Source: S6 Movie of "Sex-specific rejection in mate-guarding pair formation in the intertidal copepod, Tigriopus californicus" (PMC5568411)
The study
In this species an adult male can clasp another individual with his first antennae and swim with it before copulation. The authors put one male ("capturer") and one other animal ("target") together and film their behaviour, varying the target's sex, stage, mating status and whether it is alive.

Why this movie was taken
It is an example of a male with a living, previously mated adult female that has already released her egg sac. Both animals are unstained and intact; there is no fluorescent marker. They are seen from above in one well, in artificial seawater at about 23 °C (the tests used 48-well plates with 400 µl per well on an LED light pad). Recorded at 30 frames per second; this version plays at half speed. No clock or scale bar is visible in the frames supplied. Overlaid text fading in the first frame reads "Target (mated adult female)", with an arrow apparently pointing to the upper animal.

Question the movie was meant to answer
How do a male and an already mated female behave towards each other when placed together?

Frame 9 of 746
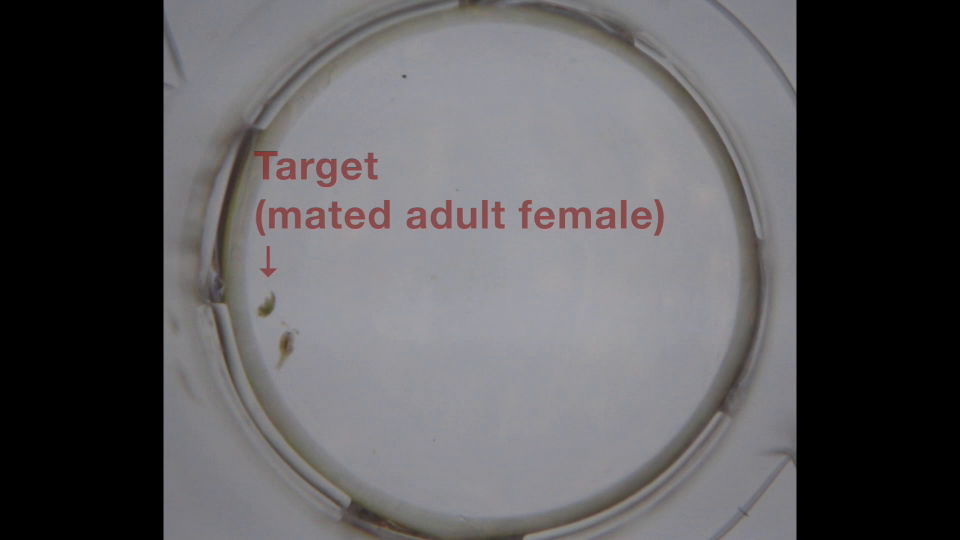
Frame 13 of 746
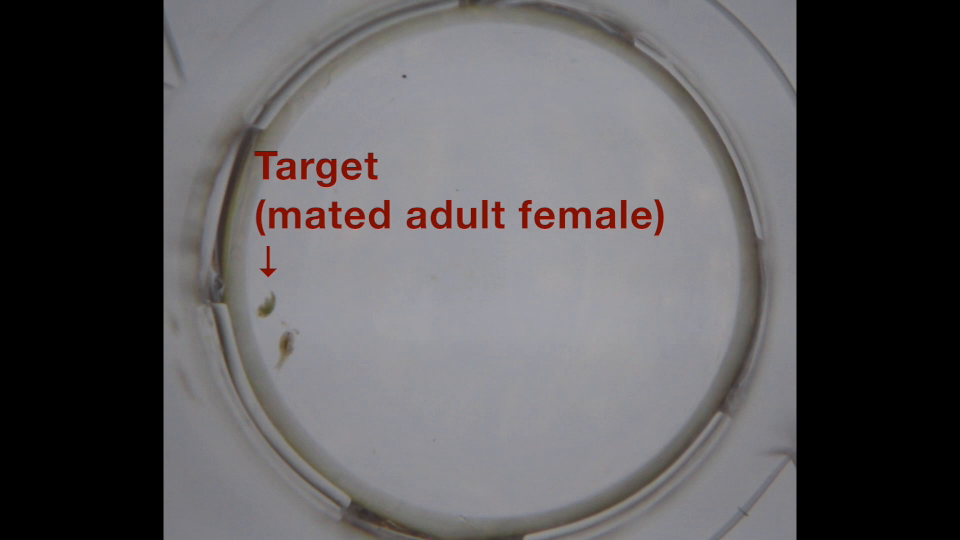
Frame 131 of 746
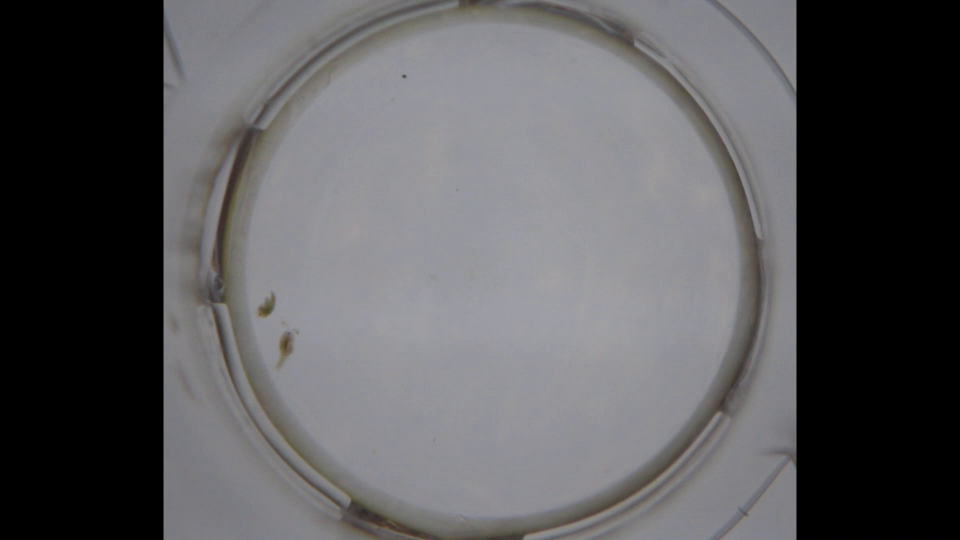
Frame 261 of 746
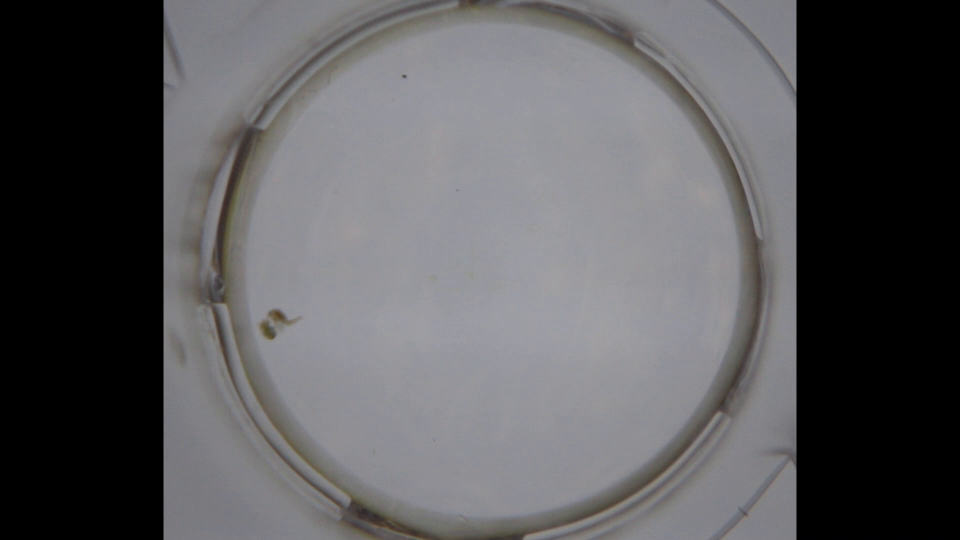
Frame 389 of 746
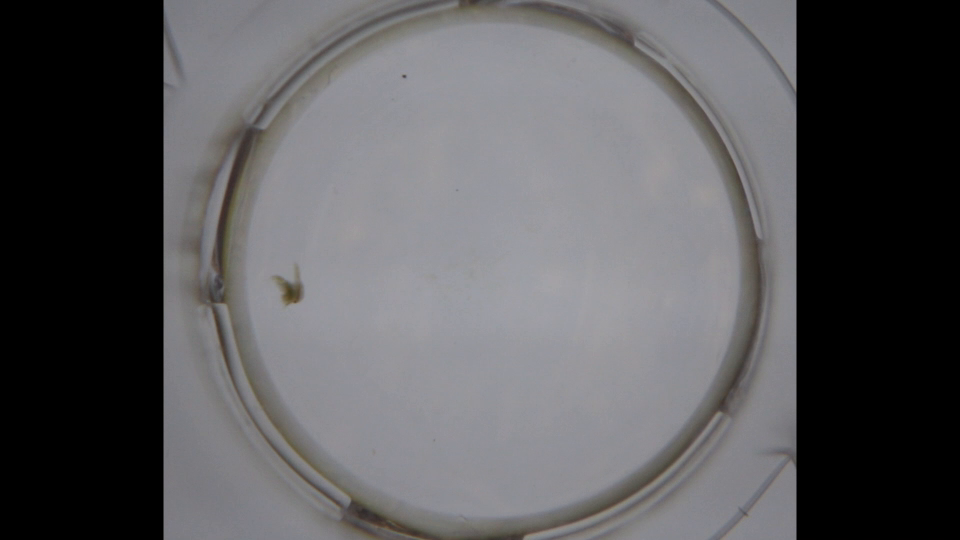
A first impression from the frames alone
The caught female stays quiet for over a second and a half and struggles only after the male lies farther forward on her. Seen: the male is at one end of the female at frame 192, overlaps her more at 213, lies folded over or beside her at 234-261, and fast blurred movement begins around 275-298. The kymograph trace drifts slowly until about frame 275, then jumps. Inference: the catch alone does not set off rejection. Her response may need contact at a particular body site, a certain duration or load of grip, or information exchanged during the hold. A two-stage capture (rear first, then forward) with rejection gated at the second stage would mean the target makes a decision. Alternatively, the male may simply become harder to tolerate as he shifts grip, or he may start the movement himself.

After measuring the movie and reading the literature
Caught female copepod pauses before she struggles
After a male copepod grabs an already mated female, the pair stays fairly still for about a second and a half before vigorous movement starts, but a female that keeps her captor pauses just as long in another film, so the pause cannot be read as a mated female's decision to reject.

The deciding tests, grip site against latency over many pairs and frame-exact leadership of the first buck, cannot be run on these films. What follows rests on three events: one mated female, one female that keeps her captor, one male target.

In Tigriopus a male hooks a target's rear and works forward along her back. The first reader saw this mated female do little for over a second and a half, and proposed that rejection is released only by the forward position.

The pause is seen in the one mated-female event. S6 is S5 at half rate, 60 frames per second of real time; the frozen opening was excluded. The male reaches her tail end at 177-183, overlaps her from 211, lies folded beside her from 229-241. Low motion lasts 1.43 s (191-275) and fast movement starts at 277. A stricter threshold leaves 0.7 s still, and the pair shifts posture within the pause.

A mated-female decision is not needed for it. The accepting female in S2 shows the same quiet run, 1.67 s; the male target in S4 does not, moving on and off from the catch. So 2 of 2 females pause, whatever the outcome. Held pairs pause again later, and one released animal rests 1.1 s unheld. The species is described as moving intermittently.

Against my reading, the male's advance precedes the first large burst in 3 of 3 events. In S2 the separation falls from 41 to 22 px during the quiet run; in S4 the bodies stack at 387-391, hold still for 1.0 s, then burst. The first rest is also the longest in both female films. A trigger linked to position or to time since the catch therefore stays open. It would not be tied to rejection, since the accepting female shows the same order, and lags vary: 0.8-1.1 s in S6, about 1.0 s in S4, about 0.6 s after the separation levels off in S2, where the male is still over her hind body. Who starts the burst is unresolved: his cluster steps farther at 273, yet she straightens at 269-275.

The paper describes the rear catch, forward crawl and vigorous movement of mated females, and short captures in Fig 4B. Figs 1, 3 and 7 give no latency, and the S6 caption omits the pause. Only that timing is new. Verdict: a real pause, probably ordinary; the decision reading cannot be told from simpler ones and is unlikely.

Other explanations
1. Advance- or time-triggered burst in any target (not mated-specific), about 25%. For: order holds in 3 of 3 events. Against: lags differ (S6 0.8-1.1 s, S4 about 1.0 s; in S2 the separation had levelled off by about 295, 0.6 s before); in S2 the male was still only over the urosome/hind body at 327, and the caption puts arrival at the cephalothorax edge near frame 360; in S4 a fast jerk (11.5 px) at 387 accompanies the stacking.
2. Mated-female decision gated at the forward grip (first reader), about 8%. For: S6 order. Against: same pause and order in S2 (1 of 1 accepting female); n=1 mated female.
3. Male starts the burst, about 5% as the whole account. His cluster steps 4.2 px at 273 against 2.1 px for hers, which is against a purely female start; but she straightens at 269-275. Unresolved.
4. Artefact (freeze, splice, speed), under 2%.

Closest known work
PMC5568411 (source, opened) is nearest: same caudal catch, forward crawl and rejection by mated females. Left as new: only the roughly 1.4-1.7 s latency in one mated female and its occurrence in one accepting female. PMC13725759 (passages opened): T. californicus hop-and-sink movement in free animals; supports intermittency, does not measure 1-s rests. PMC6194263 (passages opened): water strider, grasp-to-alignment phase with female resistance during it; no held pause. PMC8282879 (passages opened): thrips females resist once the male starts to climb; climb-linked resistance, but immediate. No copepod clasp-to-struggle latency found in open PMC titles/abstracts; non-open Tigriopus literature not searched.

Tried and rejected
Withdrawn from my first report: the claim that S2 is a counterexample because its burst begins with a rear grip; a check shows the male crawling forward throughout its quiet run. Also withdrawn: 'no fast travel for 3.3 s' in S4; there are steps of 5-6 px and an 11.5 px jerk at 387. Colour segmentation of the two animals failed and is unused. The two-cluster split is unreliable while bodies overlap. Raw frame difference is dominated by flicker. The quiet-run length is threshold dependent. The same motion measure does detect the visible pounces and bursts. S2's virginity is inferred from the text citing S1 as the virgin contrast. S1 and S3 not opened (same events as S2 and S4).

